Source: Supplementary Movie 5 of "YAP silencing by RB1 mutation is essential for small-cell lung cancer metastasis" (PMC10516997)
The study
The authors ask how the transcription co-activator YAP affects the movement and spread of human small-cell lung cancer cells. These cells grow in suspension, so they are filmed squeezed in a shallow gap under a PDMS layer, set by 3 µm beads or 3 µm pillars (which was used here is not stated).

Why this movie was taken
It shows the control condition, H209 cells (mutant for RB1 and TP53) without re-expressed YAP, for comparison with YAP-expressing cells in another movie. Green is Lifeact-TagGFP, which reports F-actin; it is overlaid on a grey transmitted-light image. Single panel. The printed clock runs from 00;00;00;00 to 00;10;03;02, read as hours;minutes;seconds;frames, so about 10 min. No scale bar is seen in the frames supplied.

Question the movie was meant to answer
Where is F-actin in a confined control cell, and how do its distribution and the cell's shape and position behave over time?

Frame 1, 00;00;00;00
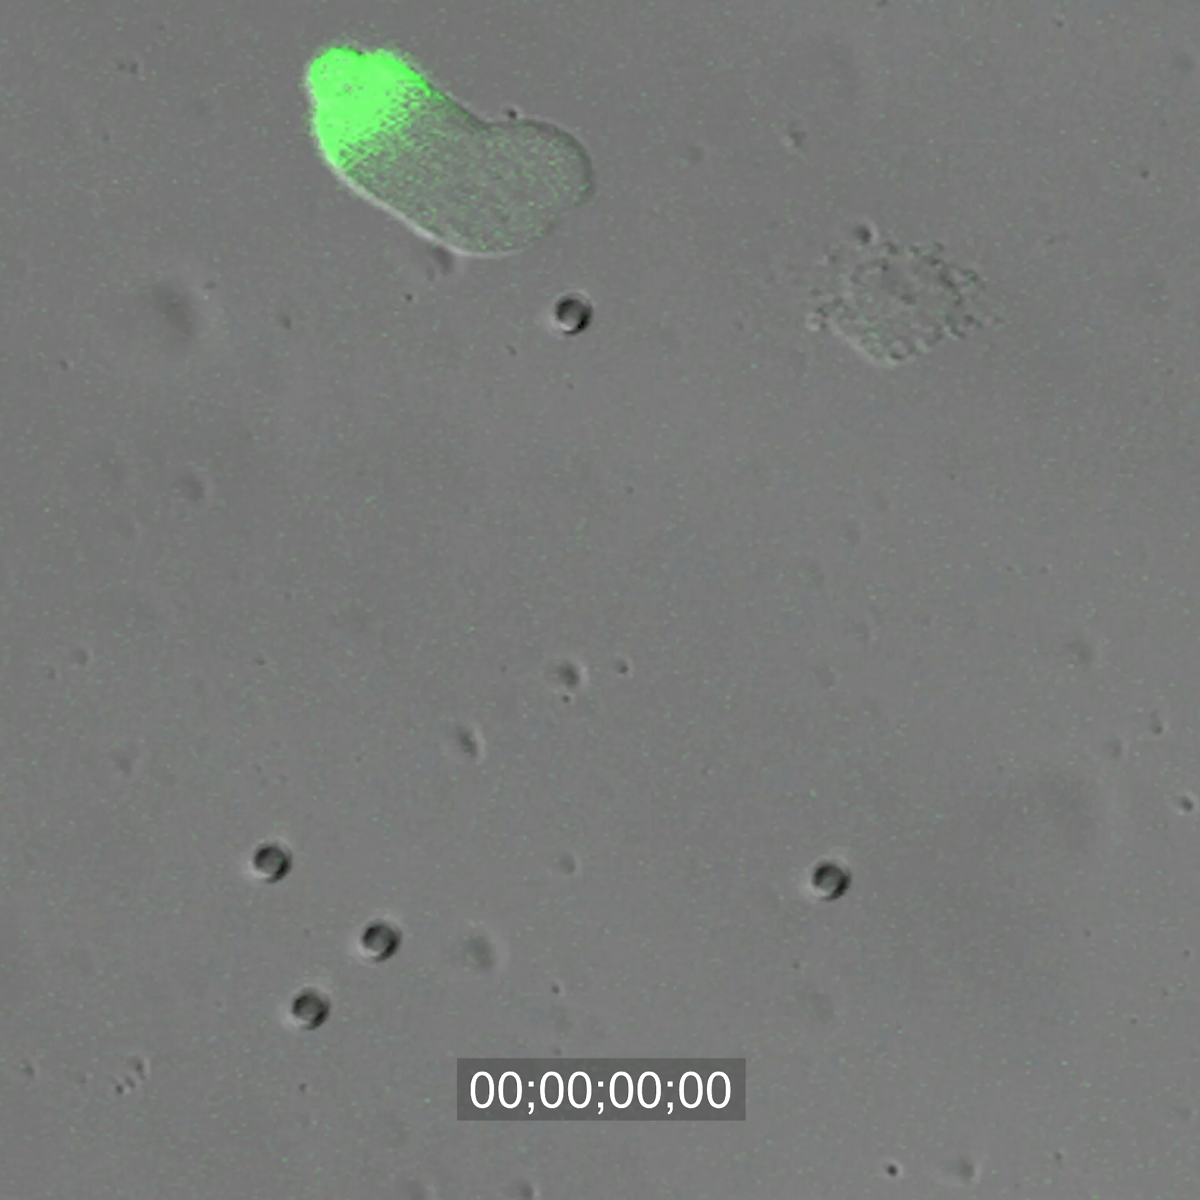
The subject is a human small-cell lung cancer cell, H209, lacking functional RB1 and p53 and without re-expressed YAP. Such cells grow in suspension with weak substrate adhesion, so the shallow gap under PDMS supplies a physical hold. The uniform round particles are probably the 3 µm spacer beads; if so, the flattened cell is about 20–25 µm long. In other confined, poorly adherent cells, cortical actomyosin contraction raises internal pressure and pushes out a large, smooth bleb. Cortex flowing backward from it gathers actin and myosin at the rear, and friction with the walls turns that flow into movement. The movie tests whether a control cell behaves this way.

The cell is already strongly polarized. Lifeact reports F-actin packed into one lobed end, bright enough to saturate, so structure inside it is hidden. Signal falls steeply into a smooth, rounded body with only faint speckle, and an indentation along one side sets off the far lobe. This resembles a leader bleb with a contracted, actin-rich rear, which would predict travel with the actin-poor end in front, but one frame cannot show direction or flow. The ragged, granular, Lifeact-negative body nearby is probably a dead or ruptured cell.

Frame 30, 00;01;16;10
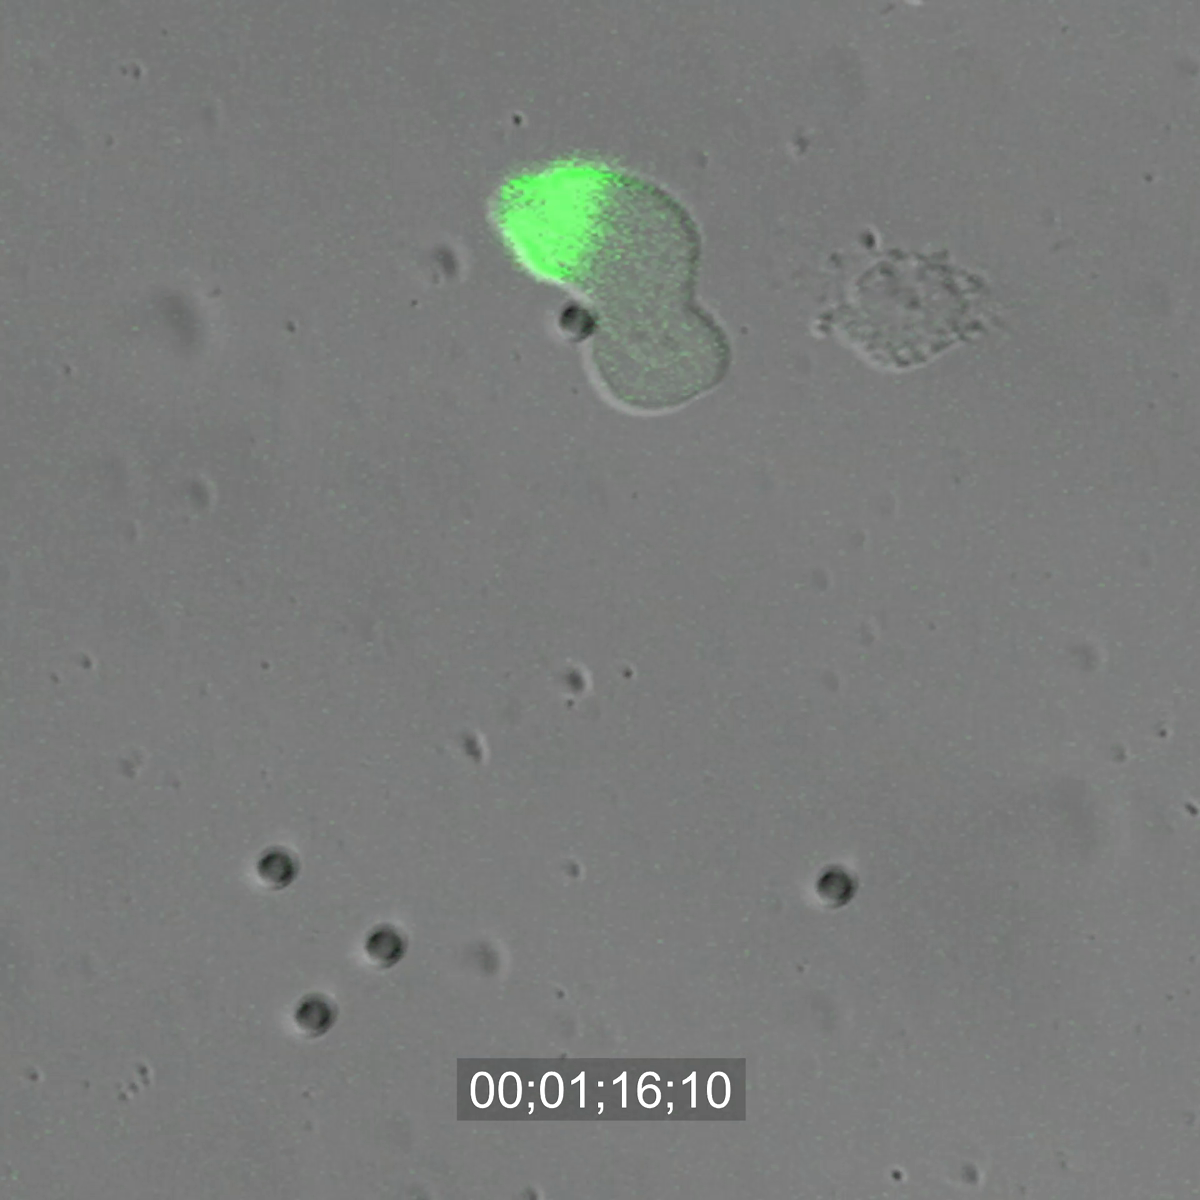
The control cell is migrating fast, with its actin-poor end leading and its Lifeact-rich end following as a rear cap, which confirms the predicted polarity. It covers most of a body length, about 15 µm in 76 s (roughly 12 µm/min) if the spheres are 3 µm beads.

The front is repeatedly remodelled: it narrows, reaches the bead, curves around it, then widens into a rounded lobe beyond. The bead does not move with the cell, which fits a spacer pinned between the walls. The new lobe is probably pressure-driven, with cytoplasm pushed forward by contraction at the rear. The waist has the bead on one side but a notch on the free side too, so a second bulge of weakly supported membrane probably contributes, rather than obstruction alone.

The F-actin cap stays at the back through this sharp turn, rounding up as it advances, so steering happens at the front without repolarization. Rearward cortical flow would explain this, but it cannot be resolved here.

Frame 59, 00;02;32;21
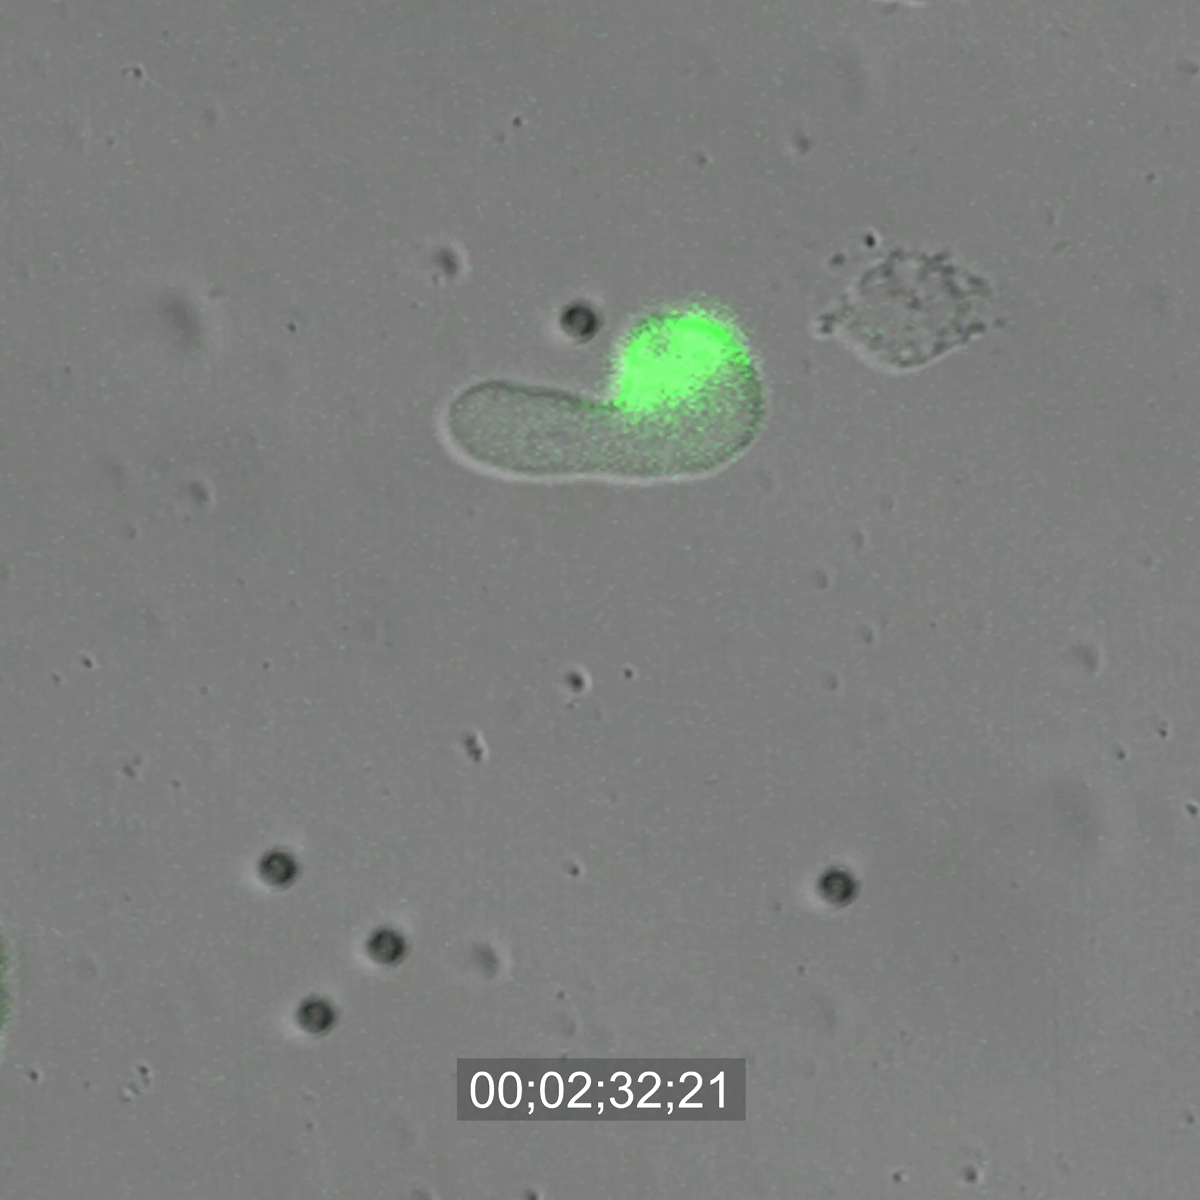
The control cell turns by opening a new front on its flank while its rear stays the rear. A bulge first pushes the existing front onward, but that edge stops advancing by about 1 min 55 s and becomes the outer side of a bend. A blunt lobe then swells out on the bead side, nearly at right angles, and lengthens by about 12 µm in the 34 s to 2 min 32 s if the bead is 3 µm, its speed roughly halving as it grows.

Lifeact stays sparse in the lobe, with no bright leading rim, which favours pressure-driven blebbing over an actin-rich lamellipodium, although a thin cortex could go undetected. The new front meets no visible obstacle, so local membrane–cortex weakening probably set its direction; the bead pressed against the rear may have contributed.

The F-actin cap squeezes past the bead and moves about 14 µm, rounding up as the cytoplasm shifts forward, as expected of a contractile rear. A faintly Lifeact-positive body, possibly another cell, appears at the field edge.

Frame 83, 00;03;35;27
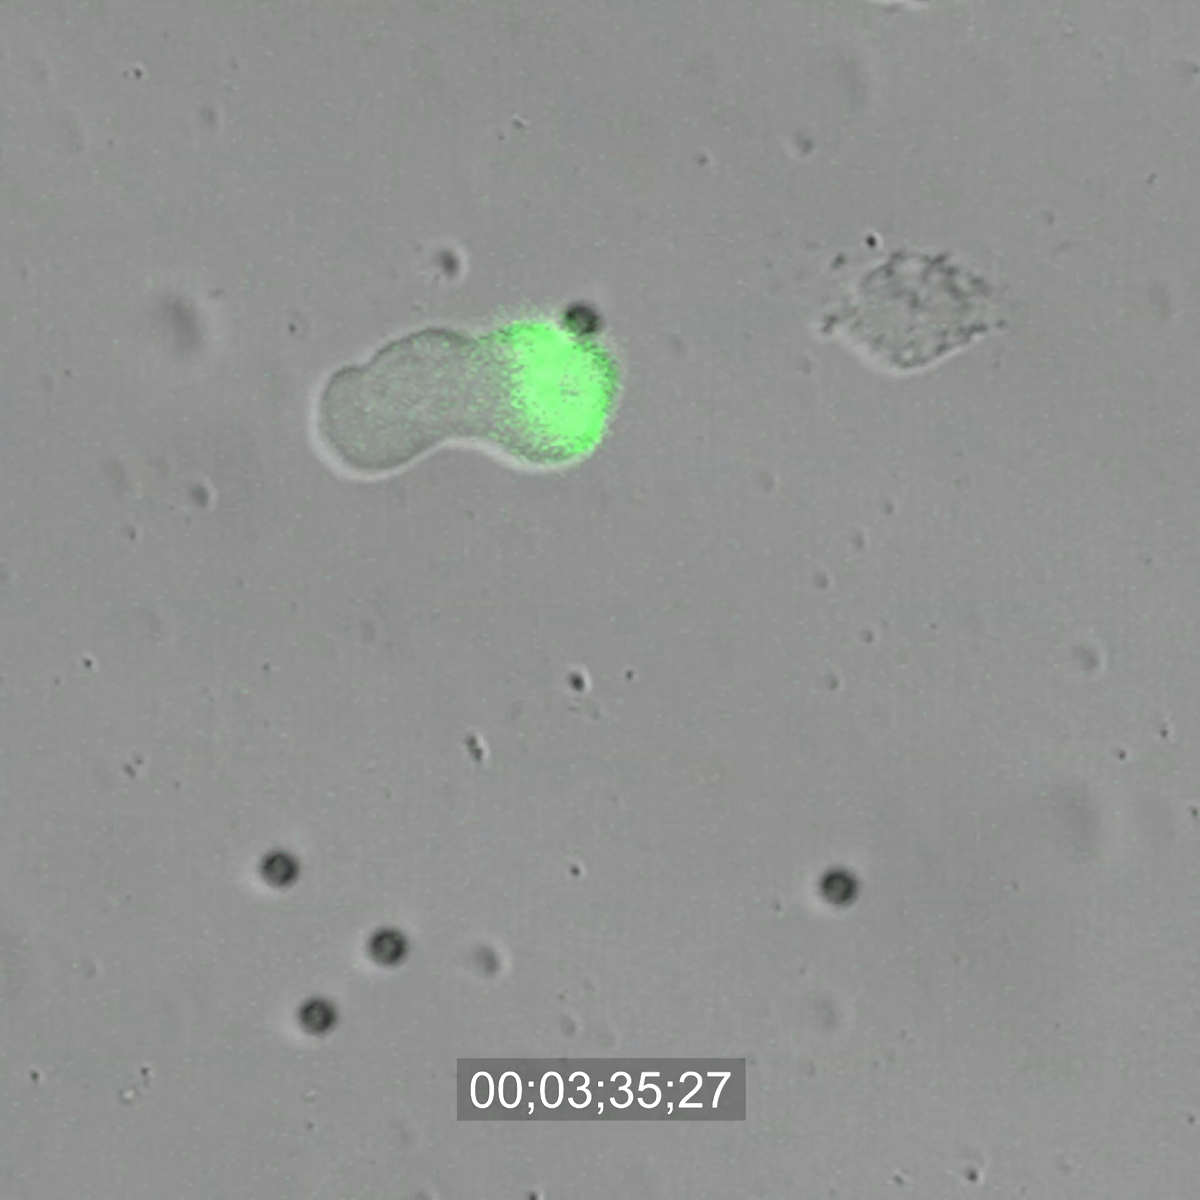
The control cell tries one direction, meets the bead, and resumes its former heading by moving its bleb site along the front, with its F-actin pole still at the back. From about 2 min 32 s the tip stops lengthening and swells sideways until it abuts the bead at about 2 min 46 s. By 2 min 51 s a bud pushes past the bead. The bulging then shifts along the leading margin away from the bead, and by 3 min 6 s it forms a lobe on the bead-free side, which carries the front about 8 µm in the next 20 s or so (if the bead is 3 µm) before slowing. The speed and the lack of a Lifeact-rich rim suggest local failure of membrane–cortex attachment under pressure. Bead contact comes just before this change and may have redirected the cell, but the earlier turn met no obstacle, so spontaneous switching is also possible.

The F-actin mass follows by about 9 µm. As the bend straightens, Lifeact comes to span the rear, including the formerly actin-poor outer bend. Cortical flow could have swept actin there, though rotation of the cap could look similar. A persistent contractile rear would keep overall travel directional while short-lived blebs steer.

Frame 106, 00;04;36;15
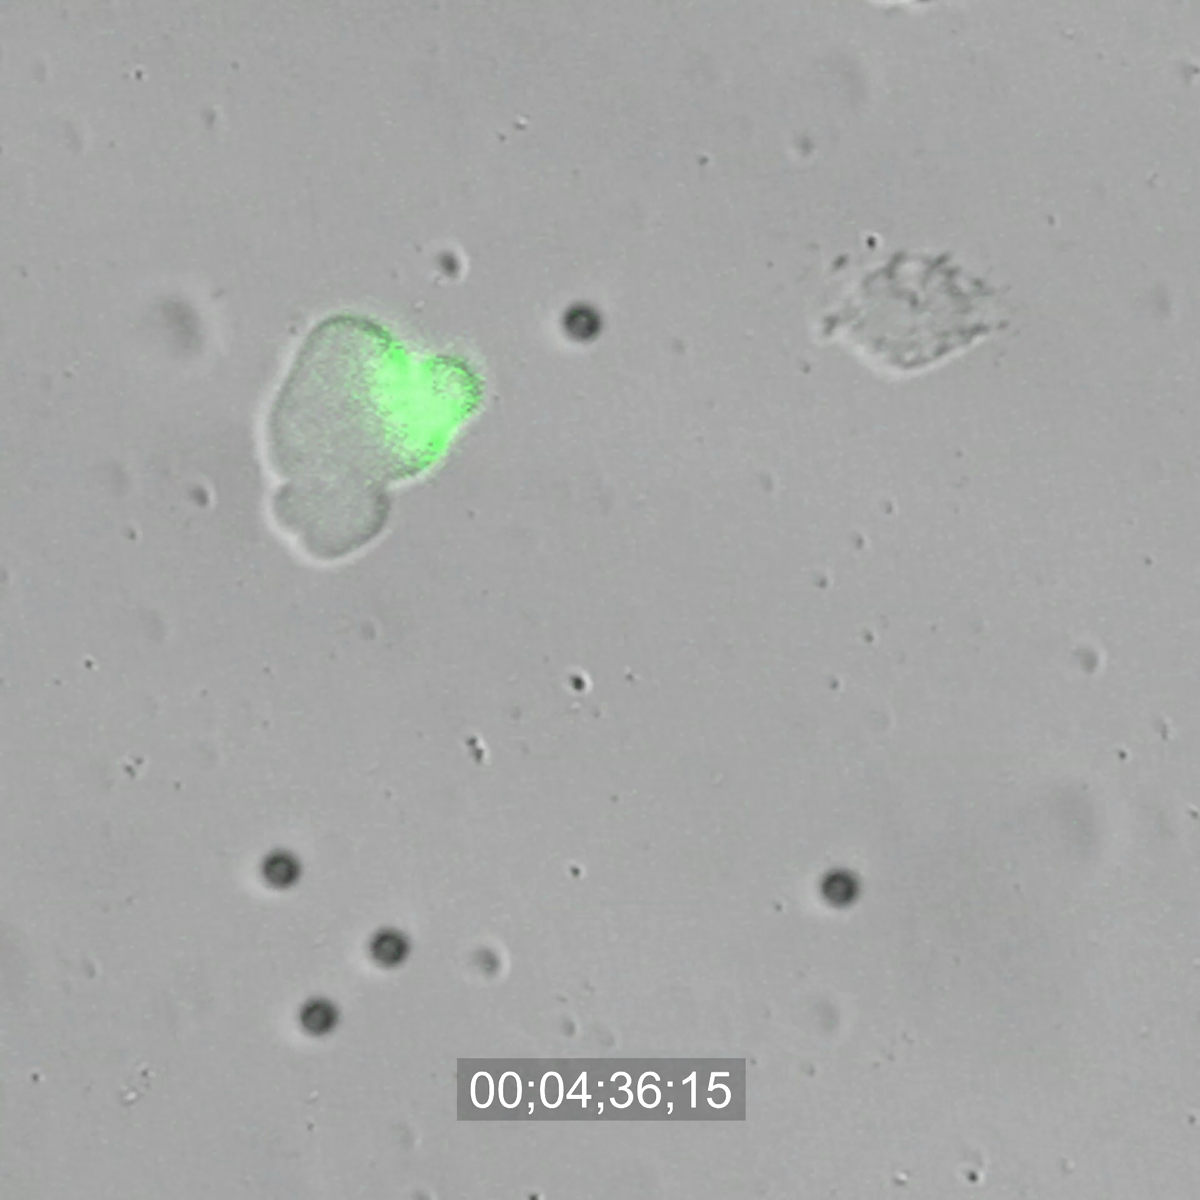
The control cell stops making one stable front: its bleb site shifts progressively around the leading half while the F-actin-rich rear keeps closing in. A lobe swells on the bead-side corner by 3 min 46 s, and the bulging then shifts across the leading edge to the opposite corner by 4 min 15 s. A narrow-necked bud appears on that flank by 4 min 26 s and widens from about 4 to over 9 µm by 4 min 36 s (if the bead is 3 µm). This resembles the "circus" blebbing of other cells, in which membrane peels from the cortex on one side of a bleb while actin rebuilds on the other; that peeling and repair are not resolved here. No bead touches the front, so here the shift of bleb site needs no obstacle, which favours spontaneous switching.

The Lifeact cap moves clear of the bead and advances about 11 µm, but the front gains only about 4 µm, so the cell shortens and broadens. The cap narrows into a notched tail, probably by contraction, displacing cytoplasm forward and sideways. Rear polarity persists, but front direction does not.

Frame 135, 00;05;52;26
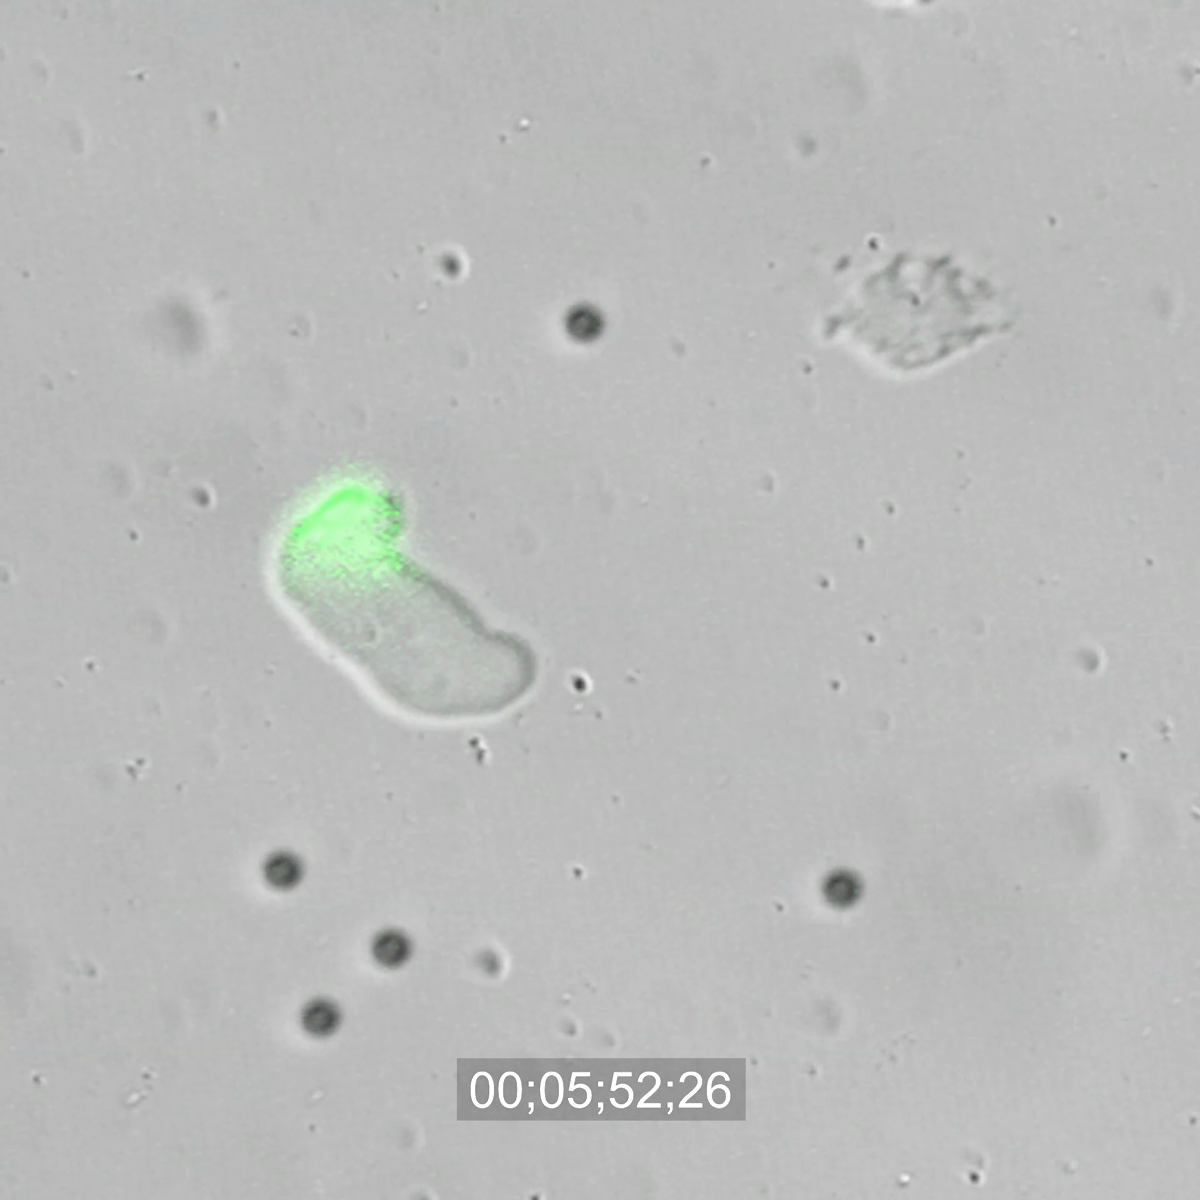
The control cell commits to the flank bud, turns its front once more, and rotates its polarity axis behind it, completing a turn of well over 90°. The bud first lengthens toward one corner. By 4 min 57 s a bulge opens at the opposite, inner corner, and by about 5 min 5 s this bulge has become the tip. By 5 min 16 s the waist has nearly gone, leaving a smooth, actin-poor leading lobe; the front gains about 18 µm net (if the beads are 3 µm). A small bulge on the inner side of the tip at 5 min 52 s suggests another turn is starting. No bead touches the front, so the direction is probably self-generated.

Lifeact spreads into the formerly actin-poor shoulder opposite the new front, while the old notched tail becomes a side knob that is still a small notch at 5 min 52 s. That favours cortical flow carrying F-actin to a new rear over simple rotation of the cap, although local assembly could contribute. The earlier idea of a fixed rear therefore needs revision: the single actin-rich pole persists, but it moves around the cortex to follow a lasting front.

